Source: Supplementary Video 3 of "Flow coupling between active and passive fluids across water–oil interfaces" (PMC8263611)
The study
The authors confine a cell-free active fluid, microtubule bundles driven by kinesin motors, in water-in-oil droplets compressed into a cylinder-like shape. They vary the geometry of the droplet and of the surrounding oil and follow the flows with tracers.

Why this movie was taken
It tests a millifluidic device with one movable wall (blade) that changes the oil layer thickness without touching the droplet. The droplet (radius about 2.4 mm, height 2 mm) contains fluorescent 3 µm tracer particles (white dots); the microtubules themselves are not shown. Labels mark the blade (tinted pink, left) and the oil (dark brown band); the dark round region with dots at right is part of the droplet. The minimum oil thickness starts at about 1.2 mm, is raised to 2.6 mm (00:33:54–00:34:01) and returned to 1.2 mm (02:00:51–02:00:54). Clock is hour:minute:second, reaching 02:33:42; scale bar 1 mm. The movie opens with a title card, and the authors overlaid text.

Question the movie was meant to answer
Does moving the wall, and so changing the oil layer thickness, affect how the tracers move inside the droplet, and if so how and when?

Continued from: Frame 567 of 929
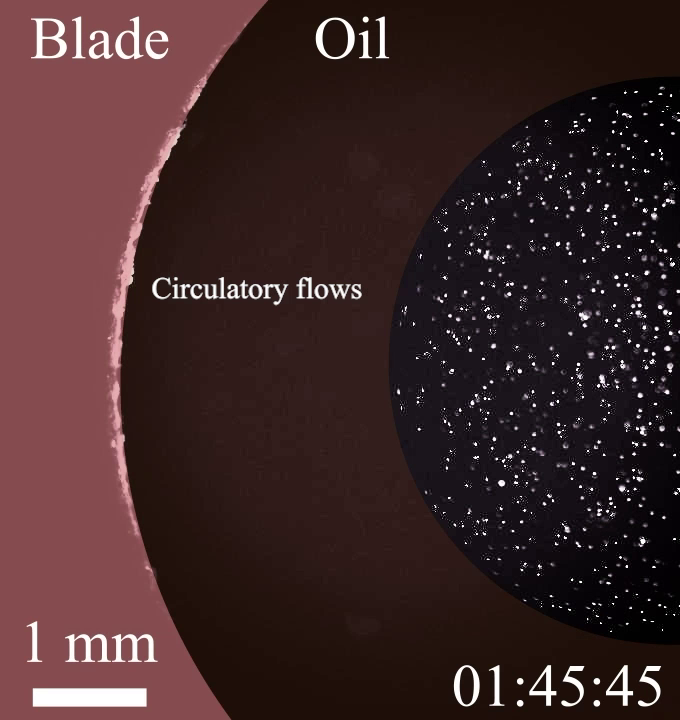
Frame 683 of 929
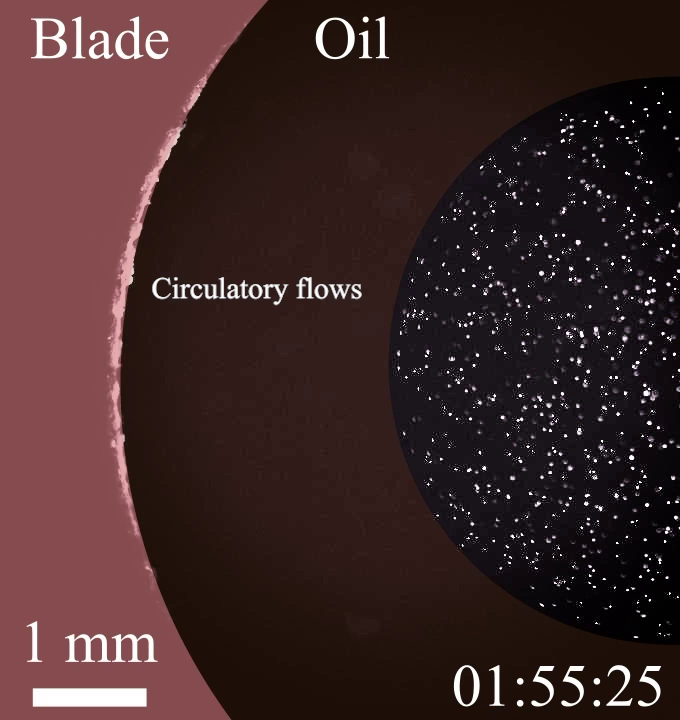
The active fluid is circulating behind thick oil, and has kept the anticlockwise sense it had before the 20-minute jump. Across almost ten minutes the score is about +0.7, every separate minute is positive, between +0.3 and +0.6, and net drift midway between centre and rim is 3 to 4 µm/s. That is slower than the nearly 6 µm/s of 01:19 to 01:24, so the circulation has lost pace while keeping its order. Partial fuel loss or a stiffer, ageing network could do this with the boundary unchanged.

The followed bead shows that local motion still departs from the average. It creeps about 0.1 mm in 90 seconds, then goes about 0.3 mm in the next 100, roughly 3 µm/s; diffusion would give under 10 µm. Its path bends away from the rim toward the droplet's centre, partly against the general rotation. Local eddies or vertical turnover on top of the circulation would explain that, or a bead held for a time on a bundle.

The tight groups noted earlier have dispersed, which weakens the idea of a clumping network. The blade holds still about five minutes before the wall returns, and fuel has clearly not run out.

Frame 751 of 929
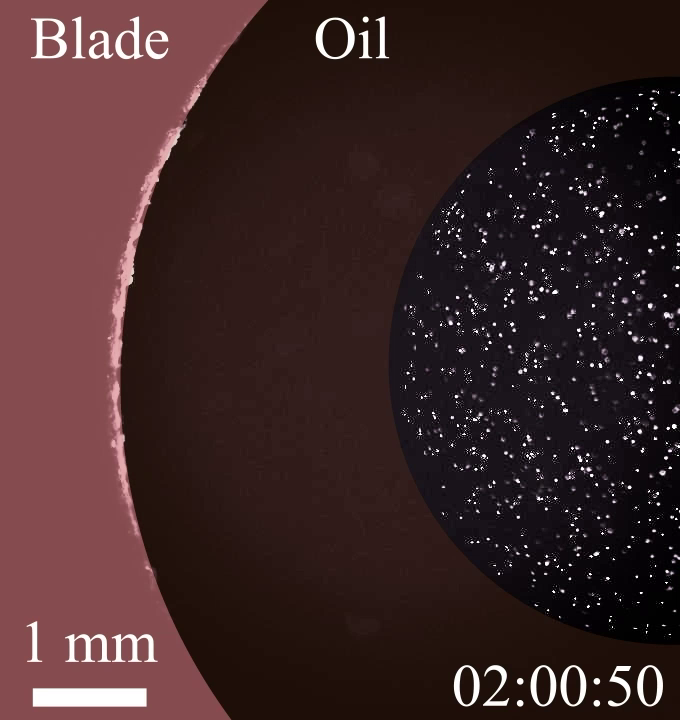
The active fluid reaches the end of its thick-oil stretch, about 87 minutes long, still circulating anticlockwise but less tidily. Over these five minutes the score is about +0.4, down from about +0.7, with single minutes between about +0.25 and +0.6. In the last one-second steps, where tracer patches can be followed directly, they move at 5.7 µm/s on average, of which about 3 µm/s is net anticlockwise travel. Kinesins are therefore still sliding bundles and renewing stress, while rotation and local eddies share the motion.

The loosening begins before the wall moves, so it belongs to the droplet itself: a slow fluctuation or early ageing of the bundle network could do it. Beads stay spread up to the interface without lasting clumps, so the network shows no sign of collapsing and dragging them together. The loss of the "Circulatory flows" label by 02:00:50 is an edit, not the flow breaking down.

The blade holds still, with the gap near 2.4 mm. If circulation disappears after the wall returns, this partial decline must be remembered as a competing cause, although a flow that stopped altogether for want of fuel would not fit the speed measured here.

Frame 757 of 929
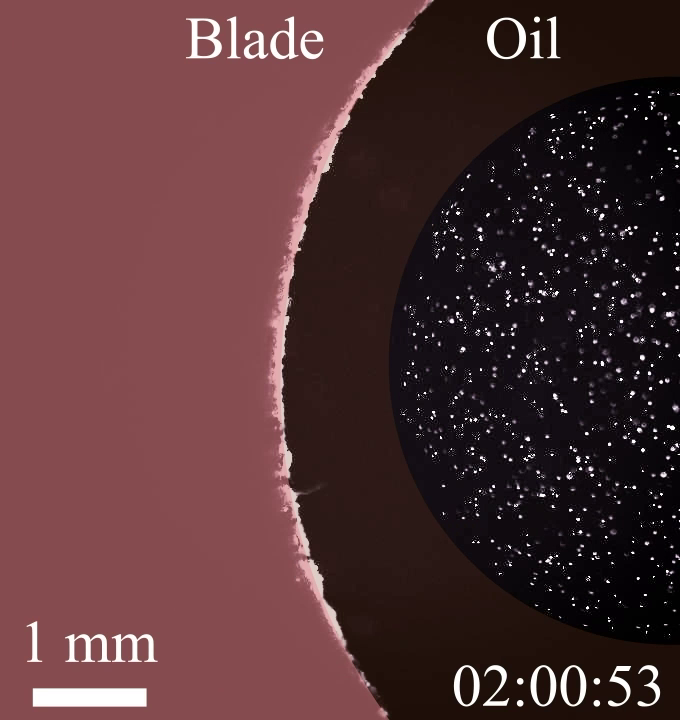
The active fluid now faces strong oil resistance again, but its internal flow has not had time to respond. The blade creeps inward at first, narrowing the gap from about 2.4 to 2.1 mm over roughly two seconds, then jumps to about 0.9 mm between 02:00:52 and 02:00:53, close to the original thin-oil gap of 1.0 mm.

Oil must have been pushed aside, yet the tracers keep moving at 5.7 µm/s before and across the jump, with the same net anticlockwise travel of about 3 µm/s and no net push away from the wall. The droplet is therefore neither shoved nor jolted into a new flow, possibly because its compression between plates holds it in place.

With the wall close, oil dragged by the moving interface should be sheared more steeply and resist it more. If the circulation rests on bundles aligned along the rim, that extra drag would probably disrupt them only gradually, as extending bundles buckle and reorient. Three seconds cannot test this. Since the fluid was still circulating at a healthy speed when the wall returned, any later loss should not be blamed on exhausted fuel alone.

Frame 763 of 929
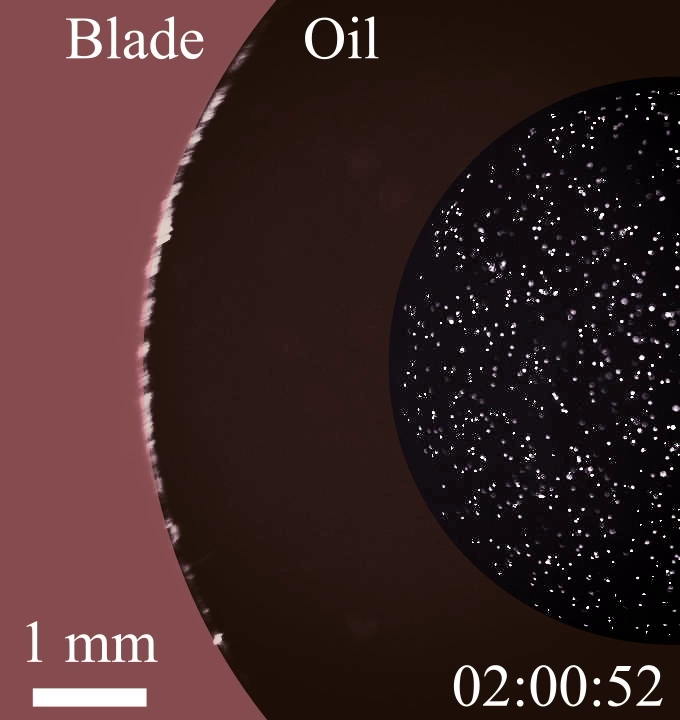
The active fluid has not gone back to a thick-oil environment. The clock runs on to 02:00:55, with the wall holding near the droplet at about 0.9 mm, then returns to 02:00:52, so the authors are replaying the blade's approach. The tracers in the replayed moment lie exactly where they did the first time, so the widened gap of about 2.1 mm is not a second withdrawal and adds no new test of reversibility.

The seconds before the replay do extend the comparison across the jump. Although the wall crossed more than 1 mm of oil in about a second, tracers in the two seconds that follow still move at 5.7 µm/s with about 3 µm/s of net anticlockwise travel, essentially the values before it. This supports the earlier reading that displaced oil does not jolt the aqueous fluid, and it shows that the circulation outlives the first seconds of added drag. Any loss of circulation would have to develop later, probably as bundles reorganise under that drag.

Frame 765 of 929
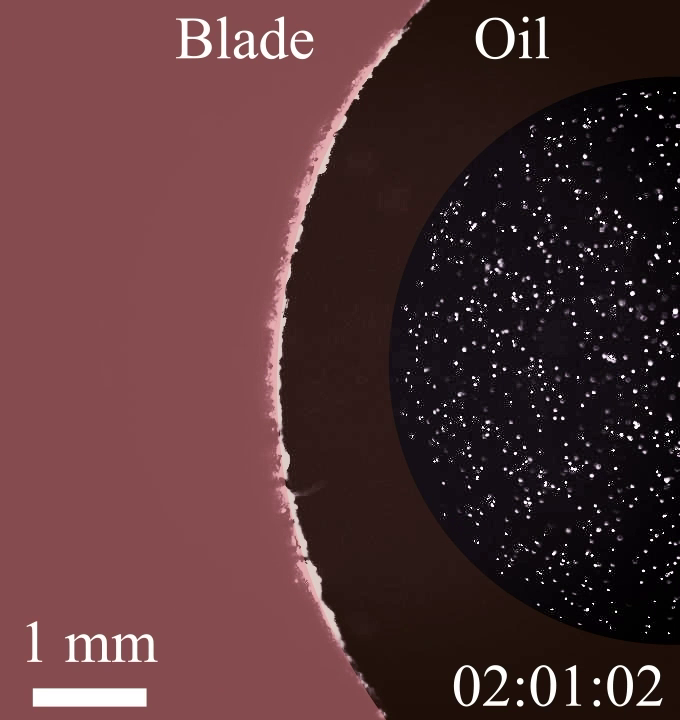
The active fluid is now back behind thin oil, about nine seconds after the wall's jump, and is still being stirred; no loss of circulation can be read yet. The replay has ended: the clock has moved on to 02:01:02, and the blade holds near the droplet with a gap of about 0.9 mm, so the stronger oil resistance is now sustained.

The beads' arrangement has changed in many places since the last seconds before the replay, while they stay spread up to the interface. Diffusion would move each only 2 to 3 µm, whereas the 5.7 µm/s measured just after the jump would carry them about 40 µm in the seven seconds from 02:00:55, so the turnover is what continued motor-driven flow predicts. Kinesins are therefore probably still extending bundles and carrying the beads, with drift through focus adding to it. One step this long is not enough to say which way they go.

Extra drag should reach the interface within seconds, but bundles that had aligned there would probably take minutes to buckle and reorient.

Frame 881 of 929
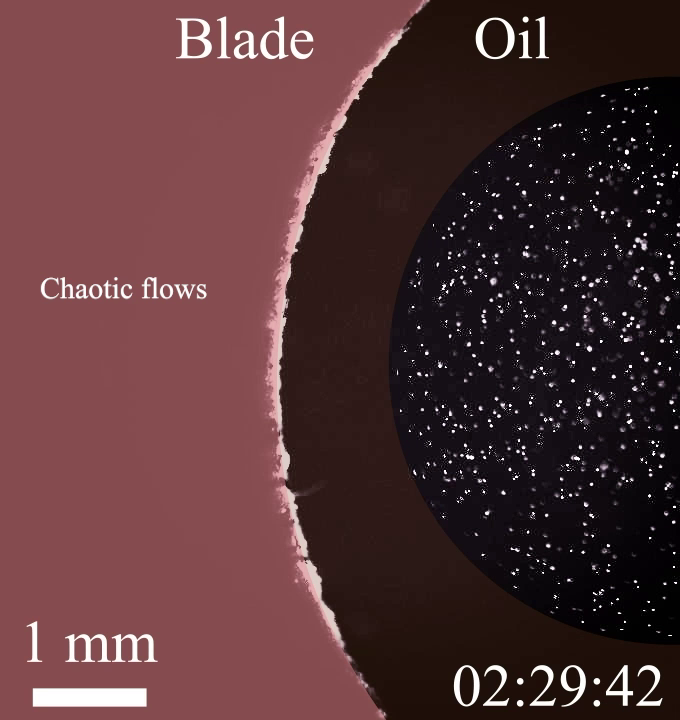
The active fluid loses its circulation gradually after the oil is thinned. Through the first two minutes or so the tracers still run anticlockwise, with a score of about +0.4, and by 02:03:50 it has eased to about +0.2. The authors' "Suppressing circulatory flows" label appears at about 02:03:20. The movie then skips ahead 100 seconds at a time, too coarse to follow direction. When ten-second sampling resumes at 02:25:02 the shared rotation is gone, near zero, and it then turns weakly clockwise, to about -0.3 or -0.4. "Chaotic flows" fades in at about 02:26:00.

Circulation therefore outlasts the wall's jump by minutes and is lost somewhere in the following 21, probably because added drag at the interface lets extending bundles buckle out of alignment. Tracers still move at about 4 µm/s, close to their pace late in the thick-oil stretch, when they circulated. The loss is thus a loss of shared direction, not simple exhaustion. Beads remain spread to the interface and the gap holds near 0.9 mm.

A return to weak, unsteady rotation weakens one-way ageing as the sole cause, but circulation had begun to loosen before the wall moved, and this is one cycle.

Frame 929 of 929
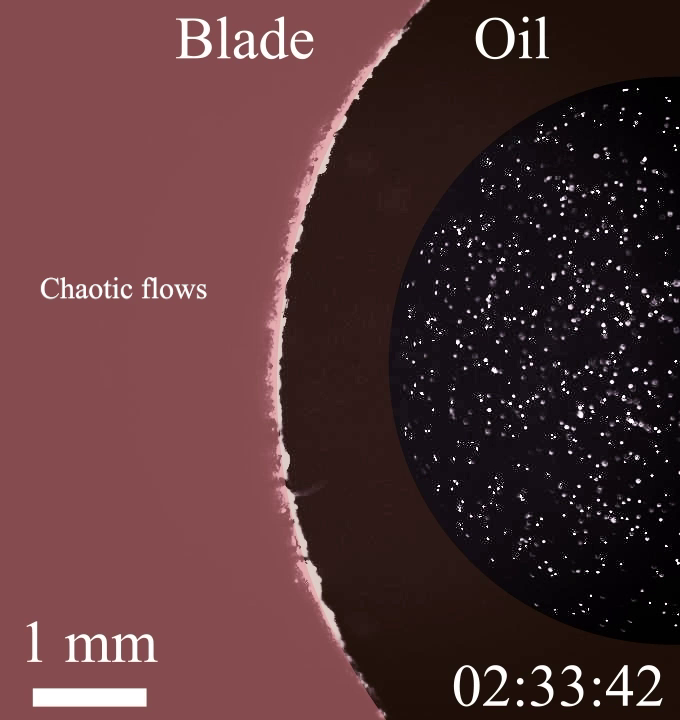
The active fluid ends the movie still driven behind thin oil, about 33 minutes after the wall returned, with only a weak net rotation left. Over these last four minutes the score is about -0.3 to -0.4, a partial clockwise drift of 1 to 2 µm/s. This is the opposite sense to the thick-oil circulation and about as strong as the drift just before the oil was first thickened. "Chaotic flows" therefore describes a mostly disordered fluid rather than one with no rotation at all.

Tracers still move at roughly 4 µm/s, when diffusion would carry each only about 5 µm in 40 seconds, so kinesins are still extending and buckling bundles. That is about a third slower than behind thin oil at the start, which probably reflects falling fuel or an ageing network. Loose bead groups in the droplet's interior at 02:31:02 have dispersed by 02:31:42, arguing against permanent clumping. The blade holds still.

Wall movement therefore neither stops the motors nor instantly redirects the beads. Thick oil accompanies a sustained circulation that takes many minutes to form, and thin oil accompanies its loss, probably because oil drag at the interface affects whether bundle stresses align. Slowing alone does not explain the loss, since the late thick-oil circulation ran at a similar pace.

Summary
Kinesins, fuelled by ATP, slide bundled microtubules apart; the bundles extend, buckle and re-form, stirring the surrounding water. The soft interface can couple this flow to the oil, so a nearby wall probably adds drag. Only tracers are visible here, in the near half of the droplet. On a rotation score of +1 for all anticlockwise, 0 for none and -1 for all clockwise, the thin-oil start (00:13 to 00:33:54, gap about 1.0 mm) wandered between about +0.4 and -0.5. The blade lurched inward, then jumped out by 00:33:58, leaving about 2.4 mm; tracers kept 6.4 µm/s and the same weak clockwise drift throughout. By 01:16:50 they circulated anticlockwise, and the score reached about +0.7 at a net drift near 6 µm/s. The circulation persisted to 02:00:50, slower and looser toward the end. The gap narrowed to about 0.9 mm at 02:00:53, again without a jolt; a short replay followed. Circulation continued for about three minutes, had gone by 02:25:02, and gave way to a weak clockwise drift until 02:33:42. Motors stayed active, though tracers ended about a third slower. Probably, oil drag affects whether bundle stresses align, rather than whether motors run.

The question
Yes, with a long delay. Moving the wall changed nothing within seconds: speed and drift were the same across both jumps (frames 305–319 and 747–761). Behind thin oil the rotation was weak and reversing, averaging near zero over 20 minutes. Behind thick oil every minute that could be measured clearly was anticlockwise, averaging about +0.5 (frames 401–489 and 567–745). After thinning it eased from about +0.4 to +0.2 in three minutes (frames 765–799), and was near zero and then weakly clockwise at the end (frames 825–929). The exact onset and loss fall in stretches sampled only every 100 seconds: between 00:36 and 01:17, and between 02:04 and 02:25. The authors' fixed-wall droplets in Supplementary Video 2 agree: the same score is about +0.5 to +0.6 with thick oil and -0.2 to 0 with thin. Still, this is one cycle in one droplet, and the circulation had begun to loosen before the wall returned, so slow ageing may contribute.

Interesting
First, thickening the oil ordered the flow without speeding it up. Early tracers moved at about 6 to 7 µm/s in both states, and late ones at 4 to 5 µm/s whether circulating or not. Oil drag may control bundle alignment and not motor output. I am fairly confident of the speeds; the mechanism is a guess. Image labelled microtubules near the interface while tracking beads, and repeat at different ATP concentrations.

Second, the circulation ran opposite to the weak drift before the oil thickened, and the drift at the end was opposite again. The boundary may permit circulation without choosing its sense. Confidence is moderate for the directions and low for the rule, with one droplet. Move the wall repeatedly in many droplets and record the sense each time.

Third, one bright bead behind thick oil moved inward and partly against the general rotation, at a changing pace of about 1 to 3 µm/s (frames 561–605). Bundles may catch and release beads, or local eddies and vertical flow may ride on the circulation. Confidence is low with one bead. Track many beads in three dimensions alongside labelled bundles.

